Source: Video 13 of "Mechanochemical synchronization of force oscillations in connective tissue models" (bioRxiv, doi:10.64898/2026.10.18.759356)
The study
The authors embed multicellular fibroblast spheroids in 3D collagen gels, calculate contractile forces from the displacement of 4 µm beads in the gel, and test how cells coordinate force generation.

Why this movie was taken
It compares a closely spaced spheroid pair (left) with a more separated pair (right). Each spheroid was made from 4000 untreated primary human luminal B breast cancer-associated fibroblasts, in 1.2 mg/ml collagen. Top: brightfield, no fluorescent marker; the spheroids are the large dark bodies. Scale bars 500 µm. Bottom: contractile pressure (Pa) of spheroid 1 (green) and spheroid 2 (orange) of each pair, high-pass filtered to remove slow changes, in a time window about 2 h wide that moves along. According to the paper, pressure is measured in a 5° cone perpendicular to the line joining the pair. The printed clock runs from 0:00:00 to 1 day 2:57:00, but the plot axis ends near 17.3 h; the two disagree, so the true frame interval is uncertain.

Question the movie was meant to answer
How does the contractile pressure of each spheroid change over time, and how, if at all, are the two curves related in the near and the distant pair?

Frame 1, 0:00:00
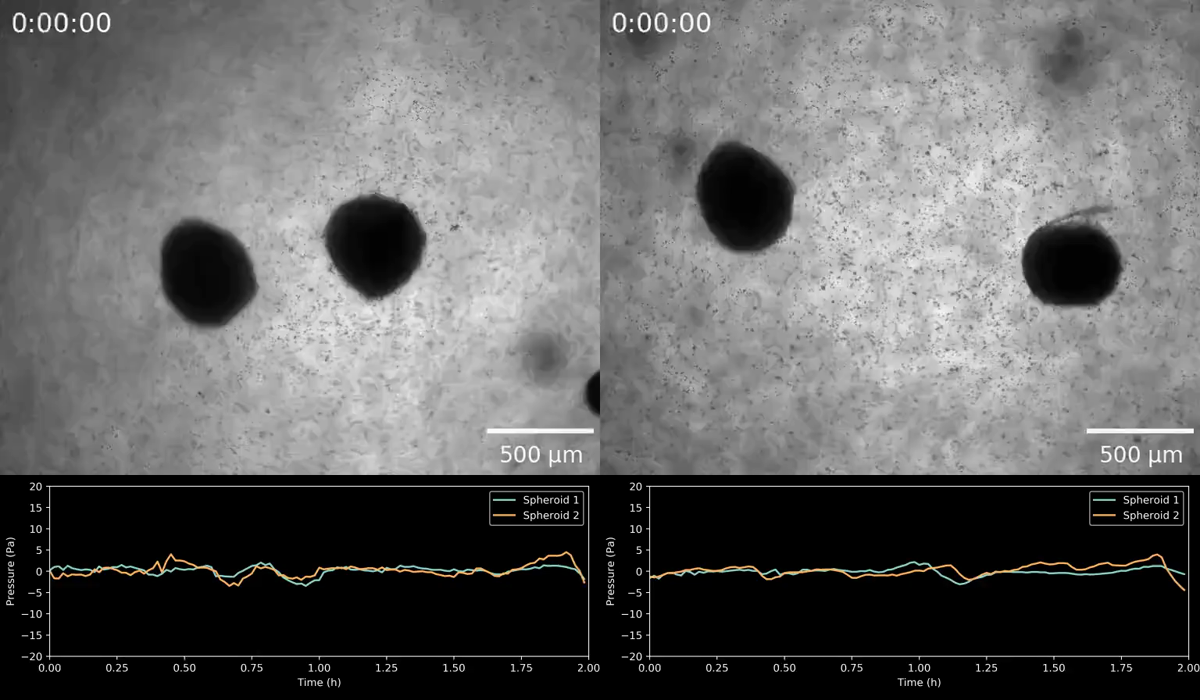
Each spheroid is a compact ball of 4000 cancer-associated fibroblasts, roughly 430–470 µm across, anchored in a collagen gel. Fibroblasts generally contract through actomyosin and pull on fibres through integrin adhesions. Collagen stiffens and aligns under tension, so it can carry one spheroid's pull to another; the small dark specks are probably mostly the beads whose displacement reports that pull. The experiment asks whether force fluctuations become related when a neighbour is close (gap roughly 350 µm) rather than distant (about 1.1 mm). Measuring perpendicular to the pair axis limits direct pickup of the neighbour's pull.

The spheroids are still smooth-edged, with no resolved invading strands or cell bridge between partners, so any early coupling would more likely be mechanical or soluble than through direct contact. The plots already cover the first 2 h, and pressure stays within about ±5 Pa. Because slow changes are filtered out, this means small fluctuations, not weak total contraction, and negative values mean dips below the trend, not pushing. The near pair shares some dips and rises around 0.6–1 h, imperfectly aligned. The distant pair also shows similar, offset swings near 1 h, and all four curves fall near 2 h, possibly a common disturbance, so coupling is not yet established.

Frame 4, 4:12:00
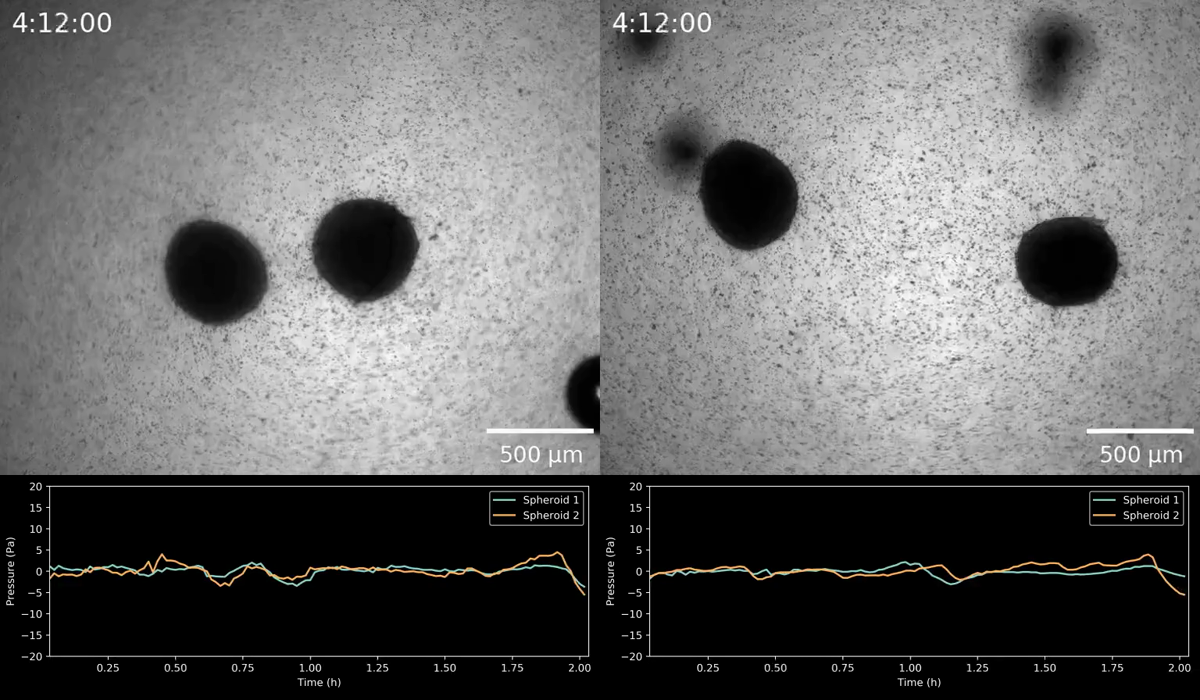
The spheroids of the near pair are drawing together. Their gap narrows from about 360 to 225 µm, with each centre shifting 40–45 µm toward the other and the rest coming from widening and rounding, while the distant pair closes by only about 55 µm of roughly 1.1 mm. Opposite movements within the near pair argue against simple stage drift. The fibroblasts are probably contracting the collagen between them, with each ball towed along the shared, tensed gel, though overall gel compaction could contribute. The near spheroids also look rounder, probably from surface tension as cells tighten together, although focus has changed too. No invading strands or cell bridge are resolved, so force transmission through the matrix remains the likelier link.

The plot has advanced only about two minutes while the clock jumps 4.2 h. The curves therefore show pressures from about two hours before this picture, somewhere during the approach, and no picture taken between the two shows how far the spheroids had moved by then. The near curves dip together, to about −4 and −5.5 Pa. In the distant pair, spheroid 2 falls to a similar depth but spheroid 1 only to about −1 Pa. The near match suggests coupling, but all four falling together still permits a common disturbance.

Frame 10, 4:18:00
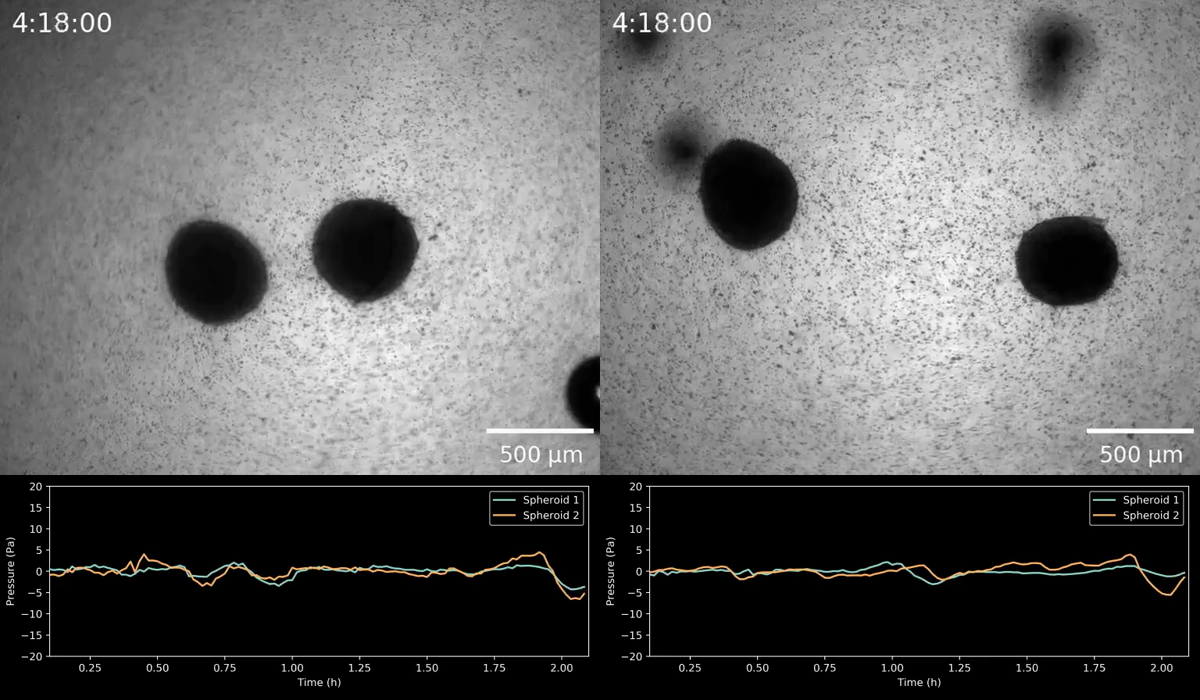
All four spheroids are coming out of the shared pressure dip, so their contraction is climbing back toward its own slow trend. In the near pair, spheroid 1 bottoms at about −4 Pa and spheroid 2 at about −6.5 Pa. Both then turn upward almost together, regaining only about 1 Pa. In the distant pair, spheroid 2 recovers faster, from about −5.5 to −1.5 Pa, and spheroid 1 returns from about −1 Pa to near zero.

The near partners share both the fall and the turn, as matrix-transmitted coupling would predict. But the distant pair turns at nearly the same plotted time, which strengthens the case for a common cause, such as a medium, temperature or focus disturbance, or a filter effect.

The curves end near 2.1 h while the pictures are from 4:12 to 4:18, so the pictures cannot show whether this swing moved the tissue. In them, the spheroids keep their outlines, yet beads flanking both near spheroids are drawn inward by about 2 µm, so the gel is still being pulled. Partial, reversible changes in actomyosin tension could produce both the plotted swing and such small movements, but these frames cannot show that.

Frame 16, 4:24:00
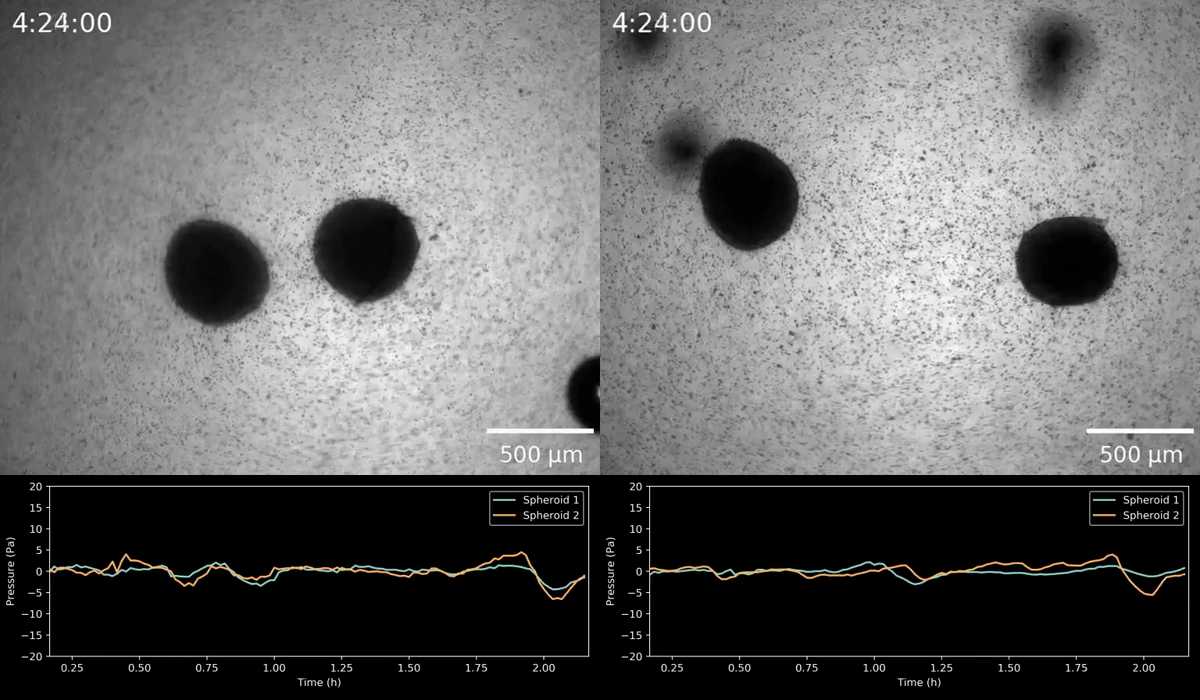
The near spheroids finish most of their recovery together, both returning to about −1 Pa. Spheroid 2 dipped deeper and regains about 4 Pa, against 2.5 Pa or so for spheroid 1, so the two curves meet and then nearly overlap. The distant partners recover less alike: spheroid 2 had already rebounded and now levels off just below zero, while spheroid 1 climbs slowly to nearly +1 Pa.

A common disturbance still best explains why all four dipped together, but the closer match in the near pair's recovery is what a shared, tensed collagen gel would add. This is one event, and high-pass filtering itself draws curves back toward zero, so it is weak evidence for coupling. In other fibroblasts, myosin activity can change contraction within minutes, so a brief loss and return of actomyosin tension is plausible but unproven. No spheroid changes shape, and neither gap clearly changes, in the pictures, which were taken about two hours after this recovery.

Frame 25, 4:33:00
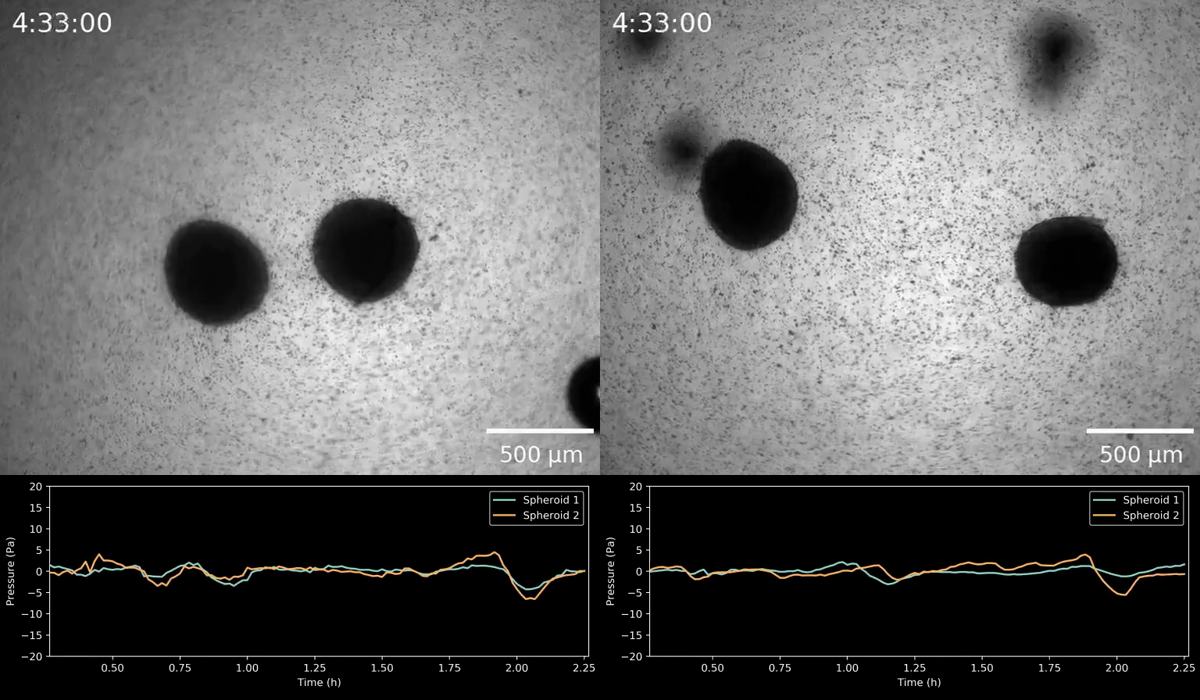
The near partners settle back to their shared trend, both reaching about 0 Pa. Spheroid 1 gets there a few plotted minutes before spheroid 2, which then catches up. The distant partners instead part ways: spheroid 1 keeps climbing to about +1.5 Pa, above its trend, while spheroid 2 stays flat just below zero.

This contrast fits neighbours that share a tensed matrix staying in step after a disturbance, while more separated fibroblast populations readjust their actomyosin tension independently. The evidence is still thin, because the distant curves differ by only about 2 Pa and high-pass filtering draws any transient back to zero, where two quiet spheroids overlap without being coupled. The small lag of spheroid 2 could be a delayed response or simply its deeper dip taking longer to fill.

The spheroids keep their shape and spacing in pictures taken more than two hours after these pressures. Since no contact or invading strand is resolved even then, neither is likely to lie behind the earlier changes.

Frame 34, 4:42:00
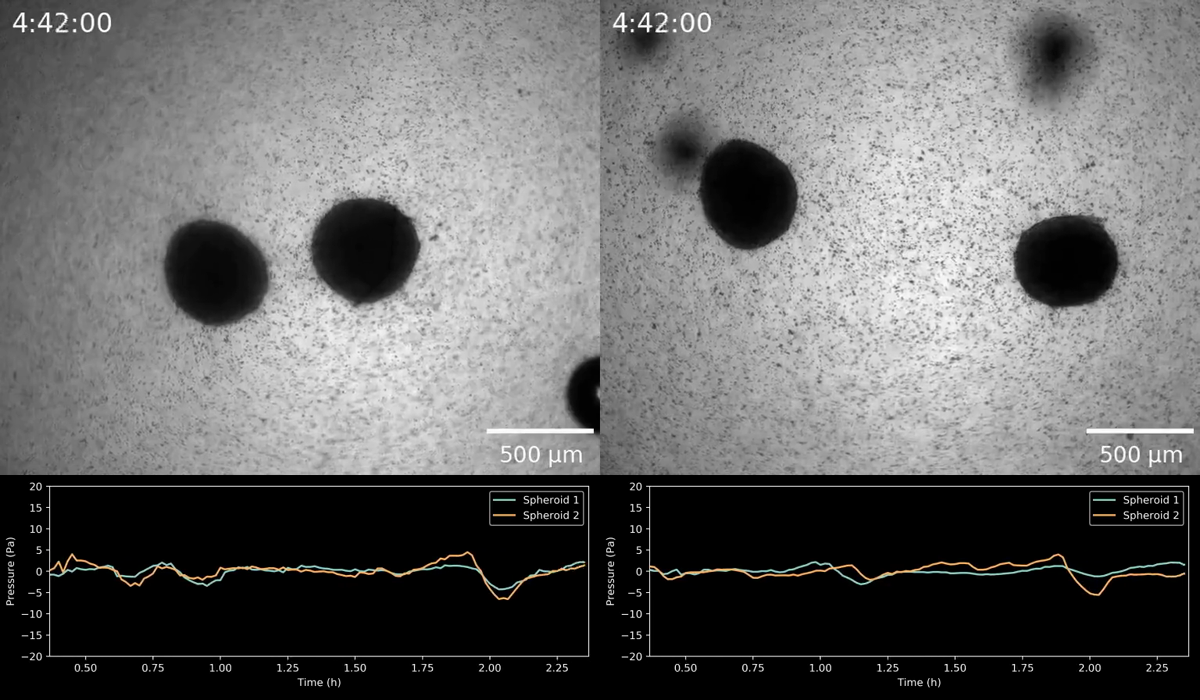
The near partners now contract slightly above their slow trends, spheroid 1 reaching about +2 Pa and spheroid 2 about +1.5 Pa, with spheroid 1 still a little ahead. Both climb gradually through zero rather than stopping there, so their agreement is no longer just two quiet spheroids overlapping at baseline. Fibroblasts on a shared, tensed matrix could rebuild actomyosin tension together this way, although a high-pass filter can itself produce an overshoot after a dip.

The distant partners remain apart: spheroid 1 levels off near +2 Pa and begins to ease, while spheroid 2 stays near −1 Pa before a slight upturn at the end. However, distant spheroid 1 matches the near pair's level without being their neighbour, so similar pressure alone does not show communication. The near-pair coupling remains suggestive, resting on one disturbance and differences of 2–3 Pa.

No spheroid changes shape or sends out strands, but the pictures are from more than two hours after these pressures, so they cannot show what remodelling went with the small force changes.

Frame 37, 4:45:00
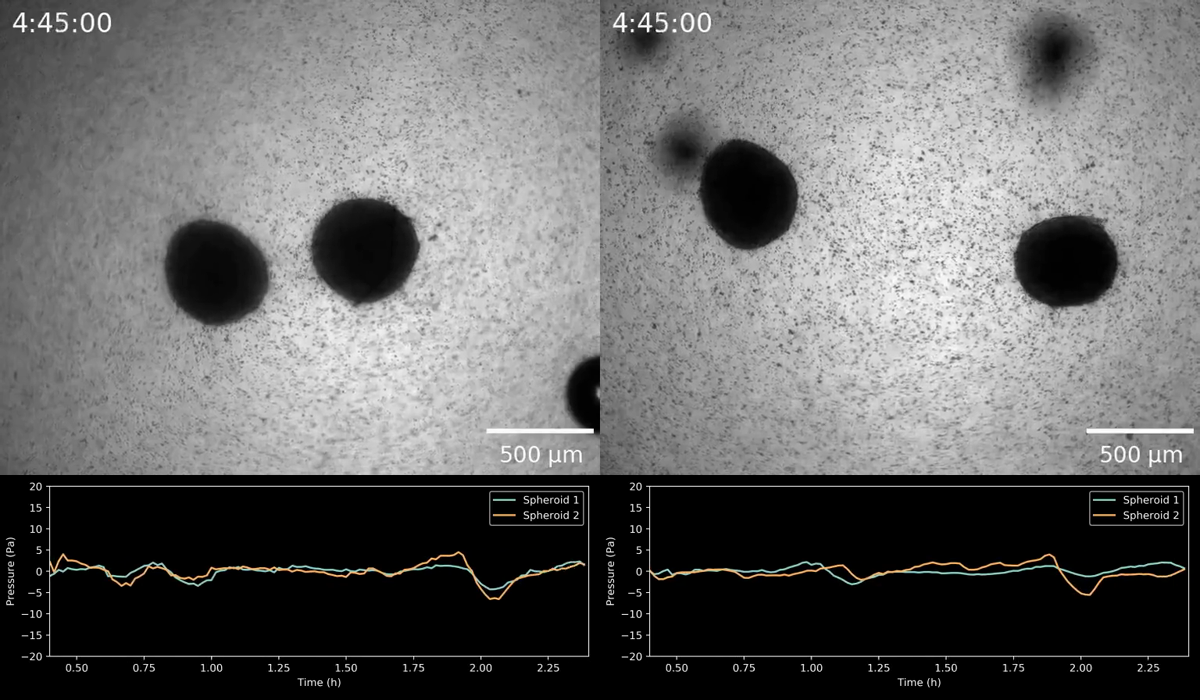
The near partners are levelling off together, both ending about 1.5–2 Pa above their slow trends. Spheroid 2 closes its small remaining lag while spheroid 1 stops rising, so their shared recovery seems to be reaching its top rather than climbing further. The distant partners also end close together, near +0.5 Pa, but from opposite directions: spheroid 1 drops from about +2 Pa as spheroid 2 rises from about −1 Pa. This looks like two curves crossing, not a shared contraction, and shows that matching values matter less than matching direction of change.

These fibroblasts may be making small, reversible adjustments in actomyosin tension, with the near pair's linked by the tensed collagen. But the changes are only 1–2 Pa over a few plotted minutes, and filtering also pulls curves back toward zero, so neither link nor independence is established. In the pictures, which are more than two hours later than these pressures, beads flanking all four spheroids are drawn in by about 1–2 µm within three minutes, too little to alter any outline.

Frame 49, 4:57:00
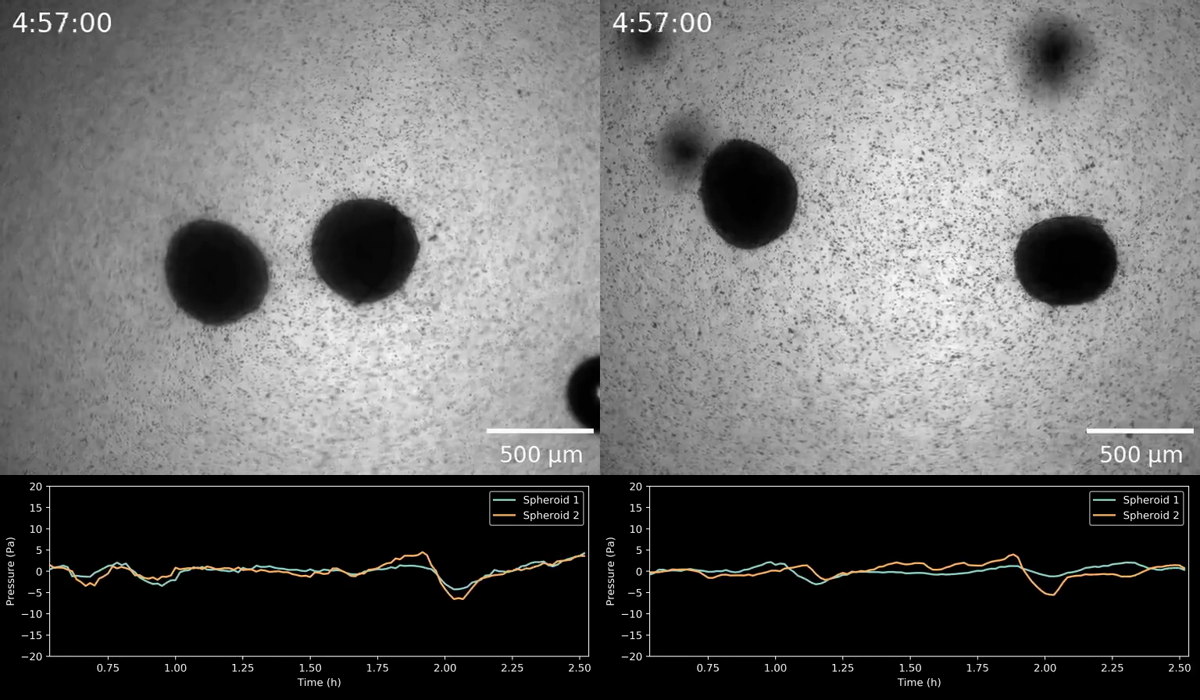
The near partners resume pulling harder together, both climbing from about 1.5–2 to about 4 Pa above their slow trends, so the earlier reading that their recovery was topping out was wrong: it was only a brief pause. This carries them away from zero, which a filter merely relaxing after the dip explains less easily. Spheroid 1 now exceeds its own pre-dip level of about 1.5 Pa and matches spheroid 2 in size as well as timing. The fibroblasts may be raising actomyosin tension as each population feels the other's pull through the collagen, though one spheroid's gel deformation could still leak into its neighbour's measurement.

The distant partners finish crossing and then stay nearly flat, spheroid 2 near +1 Pa and spheroid 1 near +0.5 Pa. Because they do not share the new rise, a disturbance common to both pairs explains it poorly. The near gap is still clear in pictures taken more than two hours after this rise, so the rise needed no contact.

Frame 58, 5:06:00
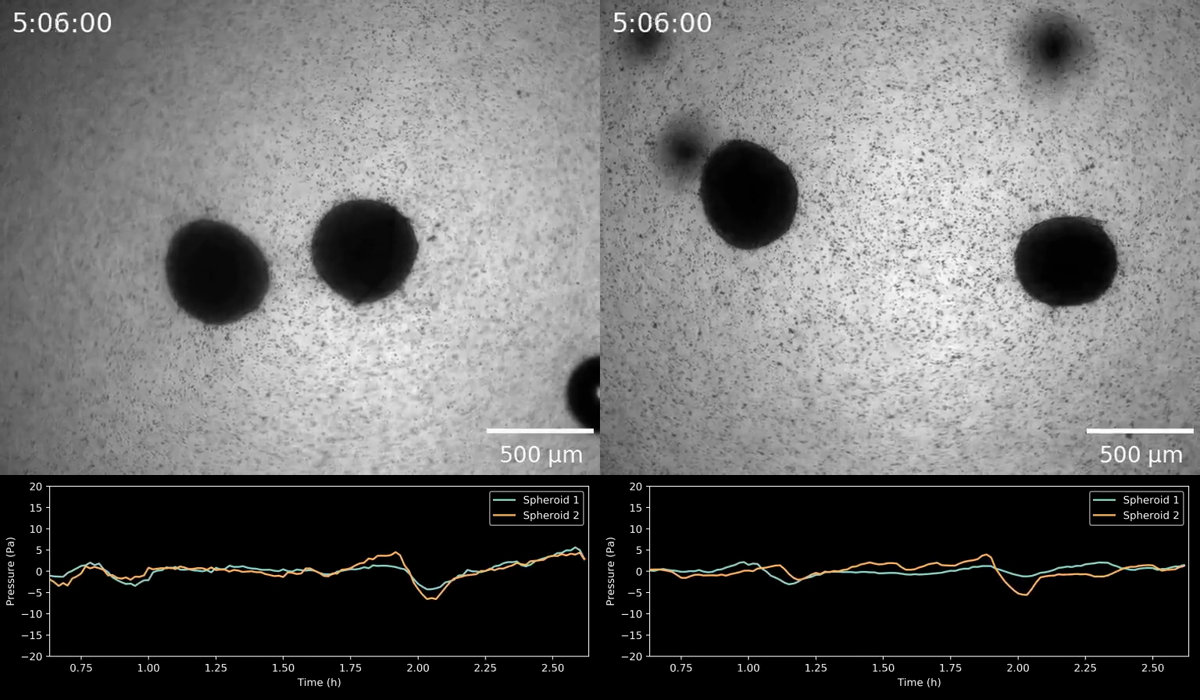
The near partners reach a shared peak in contraction and begin to ease off together, spheroid 1 from about 5.5 Pa and spheroid 2 from just over 4 Pa, both down to about 3 Pa. Their actomyosin tension probably rose and then partly relaxed in step, with the tensed collagen passing each population's change to the other. Spheroid 1 is now the stronger puller, whereas spheroid 2 had the larger swings around the earlier dip, so neither consistently dominates. The turn rests on only the last point or two, so it may be just a brief pause.

The distant partners stay near baseline and drift up to about +1 to +1.5 Pa as the near pair falls. That opposite direction again makes a disturbance common to both pairs unlikely here, although one confined to the near pair's field, or gel deformation shared between its two measurements, remains possible. In the pictures, about two and a half hours later than this peak, beads flanking both near spheroids are drawn in together by 4–5 µm, against about 1.5 µm in the distant pair, while the spheroids' outlines hardly change.

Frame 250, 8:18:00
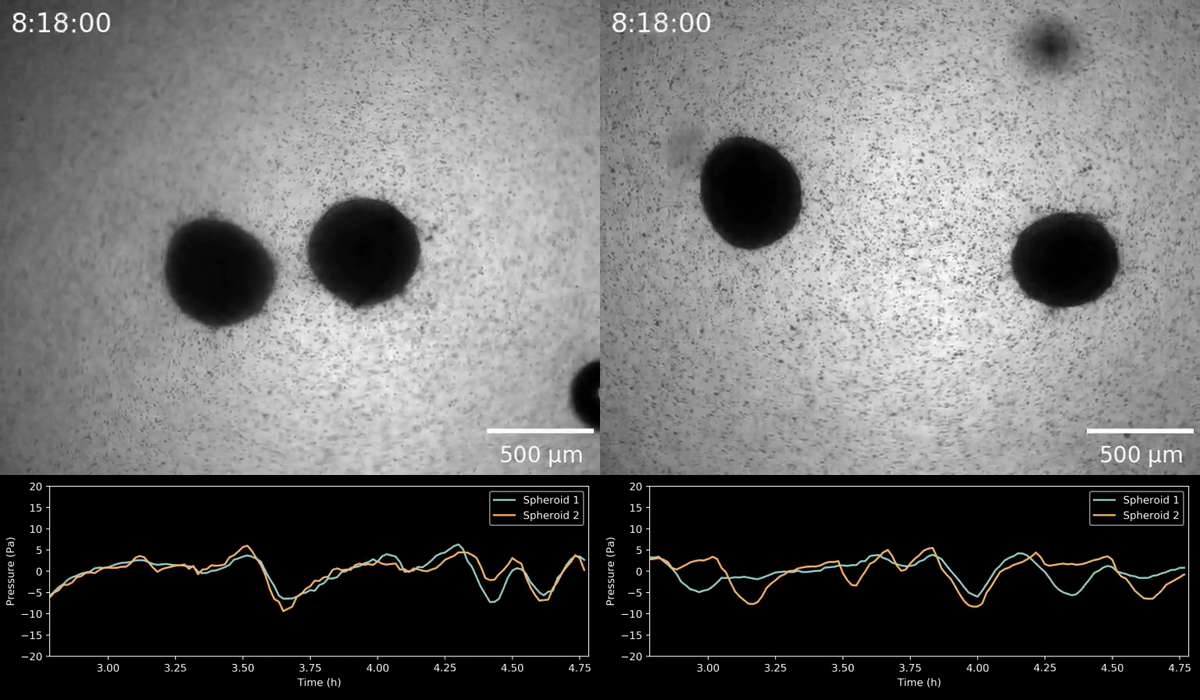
The near pair's fibroblast populations now lose and rebuild contraction repeatedly, mostly in step. The turn seen at 5:06 was no pause: both fell to about −7 to −9 Pa, then shared further dips near 3.65, 4.4 and 4.6 h on the plot. Swings are larger than before, and the first two dips drop faster than they refill, as if actomyosin tension releases abruptly and is slowly rebuilt. Neither spheroid consistently dips deeper, and near 4.4 h spheroid 1 falls about 5 Pa further, so the match is not complete.

The distant partners swing just as strongly, but mostly at separate times. They do share a dip near 4.0 h that the near pair lacks, so occasional long-range coupling or chance remains possible. With the pairs' events differing, one disturbance common to both looks unlikely as the main cause.

The gel itself pulses: beads flanking the near spheroids shuttle in and out by 4–5 µm in step, while those beside the two distant spheroids mostly do not. The near gap shrinks from about 210 to 165 µm, mostly because each spheroid looks about 5% wider, and slightly rougher margins suggest early outward spreading. The curves run only to about 4.8 h, when the pictures still showed smooth spheroids more than 200 µm apart, so the plotted synchrony came before this spreading. Collagen-borne tension is the likelier link.

